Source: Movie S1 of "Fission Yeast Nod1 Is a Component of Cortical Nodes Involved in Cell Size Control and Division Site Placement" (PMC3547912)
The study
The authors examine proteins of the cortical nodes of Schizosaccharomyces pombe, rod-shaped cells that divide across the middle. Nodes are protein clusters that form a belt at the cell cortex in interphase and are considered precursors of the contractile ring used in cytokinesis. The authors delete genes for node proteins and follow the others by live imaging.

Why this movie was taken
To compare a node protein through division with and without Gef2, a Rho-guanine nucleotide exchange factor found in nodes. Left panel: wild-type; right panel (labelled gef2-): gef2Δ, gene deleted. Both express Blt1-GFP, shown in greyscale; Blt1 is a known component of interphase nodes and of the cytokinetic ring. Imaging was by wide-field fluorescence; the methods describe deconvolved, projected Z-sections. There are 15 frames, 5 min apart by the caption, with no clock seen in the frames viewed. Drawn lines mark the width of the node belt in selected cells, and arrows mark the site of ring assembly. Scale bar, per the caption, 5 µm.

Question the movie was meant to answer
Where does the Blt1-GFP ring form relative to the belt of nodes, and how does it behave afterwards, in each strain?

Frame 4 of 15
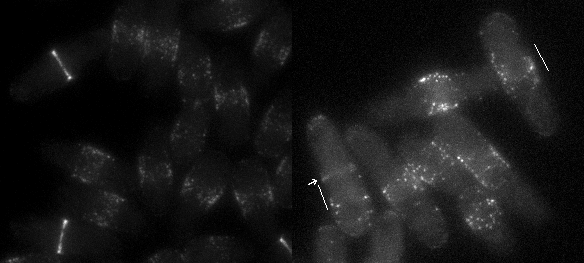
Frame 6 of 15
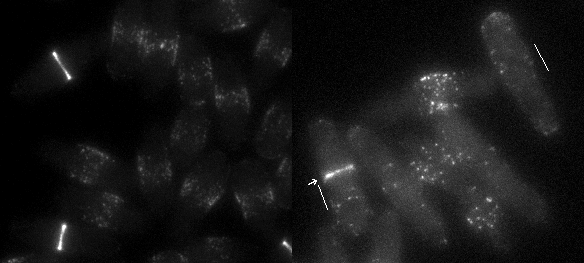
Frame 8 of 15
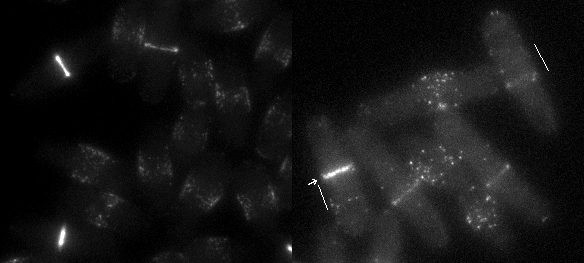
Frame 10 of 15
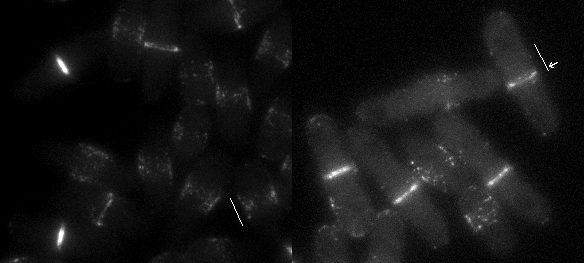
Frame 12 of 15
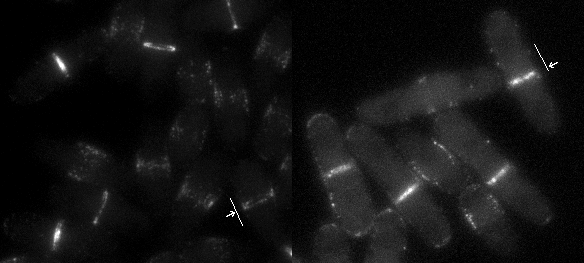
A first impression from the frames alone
Mutant belts dissolve before a ring appears, leaving a node-poor interval. In the frames, the upper marked cell loses most puncta by frames 5-6 and a faint line appears only at frames 7-8. The right unmarked cell goes through a similar diffuse period. The long cell loses its nodes step by step over frames 8-12 and gains a ring at frame 13. Wild-type cells show no such gap: puncta become a line within one or two intervals. Inference: Gef2 may hold Blt1 on the cortex through mitotic entry, so that without it mitotic node disassembly runs ahead of ring assembly. This differs from the left mutant cell, which keeps some nodes, so there may be two routes or a variable degree of node loss.

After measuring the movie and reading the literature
Mutant cells drop Blt1 before regathering a ring
In 4 of 5 measured yeast cells lacking Gef2, the marker protein Blt1 clearly left its belt of surface spots before it reappeared as a ring, whereas in 6 of 6 measured normal cells the spots condensed straight into the ring; the source paper already reports this.

Untestable first: this movie has one marker, no spindle timing and no full-volume stacks, and the paper has no second movie. It can show what Blt1 does, not why.

Fission yeast cells carry a belt of protein nodes around the middle that condenses into the division ring. The first reader noticed that in cells lacking Gef2 the Blt1-marked belt seems to dissolve before a ring appears. That is right in 4 of 5 measured mutant cells and in 0 of 6 measured wild-type cells. Midzone puncta and ring signal falls to about 0.11-0.12 of its start in three mutants, to about half in the upper marked cell, and ambiguously (0.64) in the left cell. Six filter and threshold settings give the same picture. From half loss to first line takes about 5 to 25 minutes.

Focus does shift in early frames and probably contributes: relative to a neighbour, whole-cell signal in the four clear cells dips about 13-16% and later recovers. It cannot be the main cause. The long cell still has over twenty spots while others empty, and empties itself later; a neighbour that forms no ring keeps its puncta. Meanwhile signal outside the belt and at the tips rises in all five mutants, though slightly in two, as expected if Blt1 spreads out.

The interpretation is half right. A need for Gef2 to keep Blt1 on nodes fits. Node disassembly outrunning ring assembly does not: in the paper the myosin ring forms while Blt1 is diffuse, and Blt1 joins late. Two separate routes rest on one ambiguous cell, and loss looks graded.

The finding is not new. The source says Blt1 is expelled from nodes to the tips and returns. Figure 4A shows the diffuse interval beside a gap-free wild type, and Figure S2 repeats it in nod1Δ. Figures 1, 2, 3 and 5 and supplements S1, S3 and S4 do not show it. The movie caption omits the gap, which is why it can look unreported.

One result stands against it: a 2019 study with 24 mutant and 30 wild-type cells concluded that Blt1 at nodes and ring is independent of Gef2. Variable gap length blurring an average, or strain and imaging differences, could reconcile the two; both are inference. All that is left as possibly new is the spread in gap length and completeness, which five cells cannot establish.

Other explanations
1. Focal shift. For: focus visibly changes between frames 2 and 5, whole-cell signal dips transiently, and the left cell's dip falls at those frames. Against: the long cell empties at frames 9-12, outside that shift; neighbours keep puncta in the same frames; arms and tips rise; Fig 4A and S2 repeat it. About 7% as the main cause; likely for part of the left cell's dip.

2. Bleaching. For: steady decline, neighbour 0.62 by frame 15. Against: loss is cell-specific and a bright ring follows. About 1%.

3. Premature disassembly of all node components, with ring assembly delayed. Not testable here. Against: Rlc1 forms its ring while Blt1 is absent; normal ring assembly in gef2Δ in Kwon 2019. About 5%.

4. Two distinct routes (left cell versus others). For: the left cell keeps puncta and its dip is ambiguous. Against: loss is graded across the five cells (about 0.1 in three, 0.5, 0.64), and one cell cannot define a route. About 5%.

5. Imaging stress or tag in this strain exaggerating release. For: Kwon 2019 saw no defect. Against: same outcome in a nod1Δ strain. Possible contributor, about 15%; untested and not exclusive of the main reading.

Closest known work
PMC3547912 (source, opened): same strain type, marker and event, plus a myosin marker. Left over: only the per-cell spread in gap length and completeness.

PMC6446504 (Kwon 2019, opened): Blt1p-mEGFP in wild type (n = 30) and gef2Δ (n = 24) timed from spindle pole separation; concludes Blt1p at nodes and ring is independent of Gef2p and ring assembly is normal. It conflicts with the source and this movie; I read passages, not its figure.

PMC9467510 (opened, passages only): in wild type Blt1 is described as persisting in nodes throughout the cell cycle, while Cdr2 disperses to the cytoplasm 10-12 min after spindle pole separation; it agrees with no wild-type gap and does not test gef2Δ in those passages.

Zhu 2013 and Guzman-Vendrell 2013: seen only as references; searches did not return them.

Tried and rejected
Shared defocus as the main cause (neighbours, different timing), bleaching (recovery, cell specificity), threshold dependence (six settings). My first statement that whole-cell signal is conserved compared only frames within the gap; measured from the start against a neighbour it falls about 13-16% and later recovers, so I withdrew it. The left cell was first counted as dipping; it is now ambiguous. The first ring template for the long cell was misplaced and replaced by an axis search. A check failed and was rerun as a check. Raw minima at frame 15 reflect ring fading and were ignored.

